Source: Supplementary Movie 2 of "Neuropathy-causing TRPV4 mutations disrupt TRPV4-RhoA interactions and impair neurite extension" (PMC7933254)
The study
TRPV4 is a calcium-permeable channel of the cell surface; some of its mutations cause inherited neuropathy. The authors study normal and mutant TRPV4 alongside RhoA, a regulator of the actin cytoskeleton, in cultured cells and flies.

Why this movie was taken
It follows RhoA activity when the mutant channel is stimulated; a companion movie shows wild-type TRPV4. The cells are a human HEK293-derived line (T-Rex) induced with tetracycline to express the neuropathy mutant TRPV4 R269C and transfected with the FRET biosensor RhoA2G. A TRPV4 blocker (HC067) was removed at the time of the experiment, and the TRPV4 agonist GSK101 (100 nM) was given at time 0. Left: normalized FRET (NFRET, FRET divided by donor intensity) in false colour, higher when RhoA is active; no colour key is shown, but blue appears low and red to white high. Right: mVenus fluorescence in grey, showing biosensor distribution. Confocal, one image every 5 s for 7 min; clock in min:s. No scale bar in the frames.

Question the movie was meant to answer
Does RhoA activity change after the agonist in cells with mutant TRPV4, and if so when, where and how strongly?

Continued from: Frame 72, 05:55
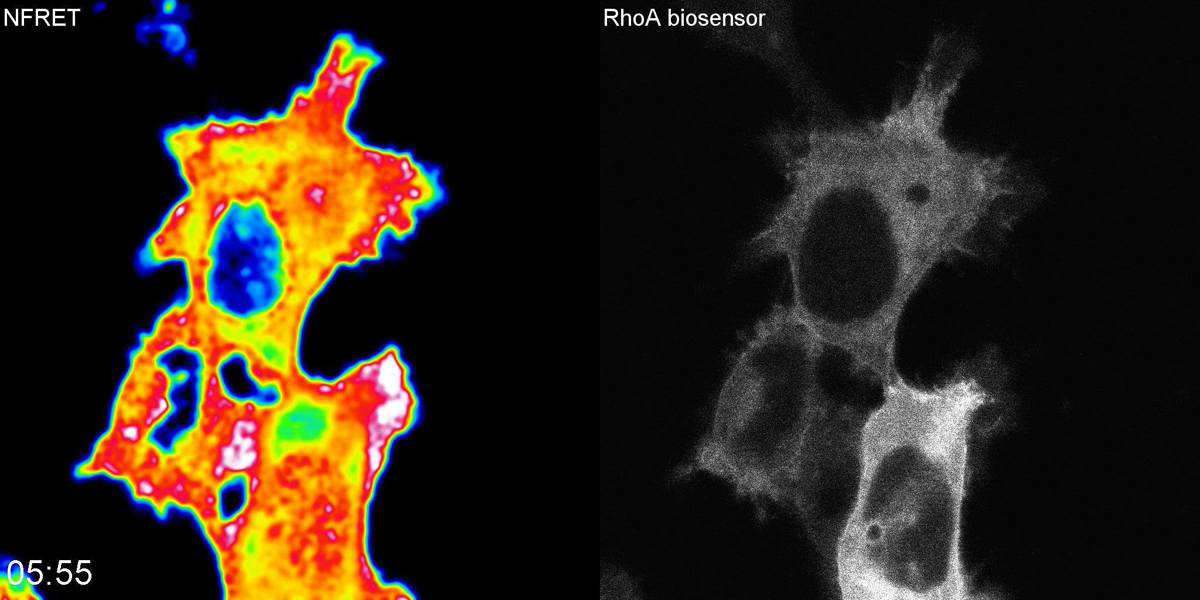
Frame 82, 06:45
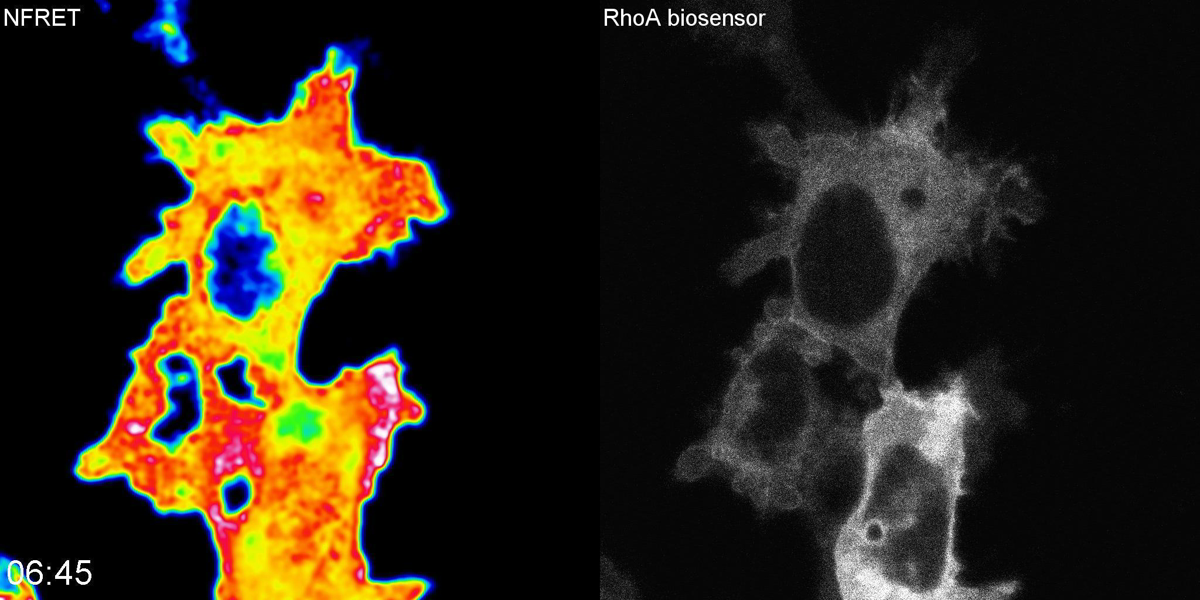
The small neighbour now blebs vigorously, the clearest mechanical sign yet of cortical contraction, even as RhoA activity stops climbing and eases. The buds it had begun by 5:55 become round, bright-rimmed blebs along its upper and lower margins and at its outer corner, enlarging and crowding together by 6:20-6:45. ROCK-driven myosin tension probably raises internal pressure, lifting membrane off a weakened cortex.

The large cells extend their edges differently. The upper cell lengthens blunt lobes from its upper corner and beside its nucleus; they fill evenly with sensor, lack a bright rim and grow steadily for most of a minute instead of ballooning and retracting. Its side protrusion spreads a sheet that folds into loops. The lower cell pushes a broad, dim sheet well beyond its fan, fullest around 6:20-6:40, while the RhoA band stays behind it at the old edge. Renewed actin-driven spreading is the likelier cause, although pressure may help push the lobes. The upper cell has begun to regain the area it lost.

NFRET falls gradually in both large bodies and in the upper cell's marginal foci, and the lower cell's fan band narrows but stays strong. GTPase-activating proteins may be catching up, or the channel may be desensitizing; the sensor is also dimming, so bleaching could contribute. The large cells have not rounded up.

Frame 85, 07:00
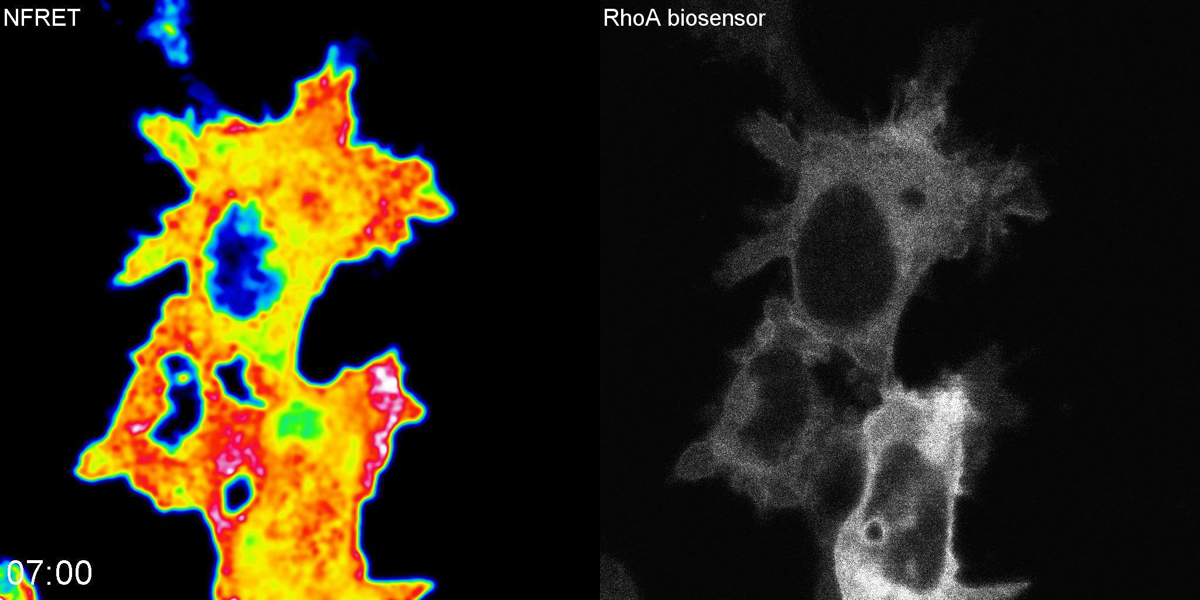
RhoA activity keeps easing in both large cells: NFRET falls across both bodies and at several of the upper cell's marginal foci, but the bodies remain above their early level. GTPase-activating proteins are probably outpacing exchange factors as channel input wanes, though bleaching remains possible. The lower cell's fan band weakens and breaks into patches, losing many of its strongest pixels of activity, yet it is still among the most active sites.

The upper cell's edges keep advancing. The lobe beside its nucleus lengthens, the corner lobe becomes angular, and the side protrusion's loops open by 6:55 into a spiky, low-NFRET fringe. These shapes suggest actin-driven protrusion resuming as tension falls. The dim sheet beyond the lower cell's fan draws back slightly. In the small neighbour the lower blebs flatten and merge into the margin and the one at the outer corner becomes angular, probably as a contractile cortex re-forms beneath them, while the round bleb at its upper end persists.

Overall, RhoA rises late and moderately, strongest at edges, shrinking the upper cell briefly without rounding either large cell; calcium's role remains inferred here.

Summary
TRPV4 R269C should admit calcium when GSK101 opens it; R269 lies where the channel binds RhoA, and the mutation weakens that binding and raises calcium entry (PMC10290081). Exchange factors then load RhoA with GTP, and active RhoA drives actin assembly and ROCK-dependent myosin tension; the movie reports only RhoA and cell shape. At 0:00 RhoA is moderately active in the two large cell bodies, higher in their protrusions and highest in a small, blebby neighbour. Until about 3:40 the bodies barely change, while RhoA foci come and go as ruffles remodel. NFRET then climbs in the upper cell's top protrusion and, from about 4:45, through both bodies; the lower cell's fan gains a strong active band. The bodies peak around 5:30–6:00, the fan near 6:00. The upper cell shrinks by about a tenth between 4:40 and 5:40, gaps open between the cells, and the neighbour contracts and blebs. From about 5:45 both large cells push out new lobes or sheets. By 7:00 NFRET has eased but remains above baseline. Neither large cell rounds up.

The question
Yes for timing and place, partly for strength. RhoA activity rises after the agonist, but late: bodies and edges at 1:45 are close to 0:00, the upper cell's top protrusion is clearly higher by 4:15, and both bodies are higher at 5:30 and 7:00. The strongest gains lie at protrusions and the lower cell's fan; the bodies gain moderately. Without a colour key the rise has no absolute size. In the companion wild-type movie the bodies rise earlier, from about 3:40, by roughly half as much on the colour scale and return almost to baseline by 7:00, so the mutant response looks larger and longer-lasting if both were displayed alike. In another companion movie of mutant cells with a calcium dye, calcium climbs only after about 9 min and RhoA 30–60 s later; a late RhoA rise therefore fits late calcium entry. Here there is no calcium signal, vehicle control or pre-agonist period, so blocker removal, ratio drift and ongoing ruffling remain alternatives.

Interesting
First, the upper cell's biosensor, evenly cytosolic at 0:00, moves toward the margin as RhoA activates: between 4:40 and 5:30 the cytoplasm below the nucleus dims by about a quarter while the nuclear signal holds, which argues against bleaching. RhoA may be leaving its cytosolic chaperone RhoGDI for the membrane; sensors of this design respond to RhoGDI (PMC4766498). I am fairly sure of the redistribution, less of the cause, because cell thickness also changes. Co-imaging a membrane marker and a GDI-insensitive sensor would test it.

Second, the upper cell's small vacuoles fade between about 3:45 and 4:30 and its larger one loses about 40% of its profile by 6:00, while a vacuole in the lower cell, blurred at 0:00, becomes sharply rimmed from 5:30. This could reflect calcium-driven membrane traffic or volume change, or focus drift. Confidence is low; z-stacks with a fluid-phase dye would help.

Third, the blebby neighbour's shape runs opposite to its RhoA activity: as NFRET falls until 5:00 it loses blebs and has spread by more than a quarter by 3:00, and as NFRET rises again with the other cells it shrinks and blebs by 6:00. It may have been stimulated already when the blocker was removed. That is a guess, because its sensor is weak; calcium imaging across washout and agonist addition would test it.

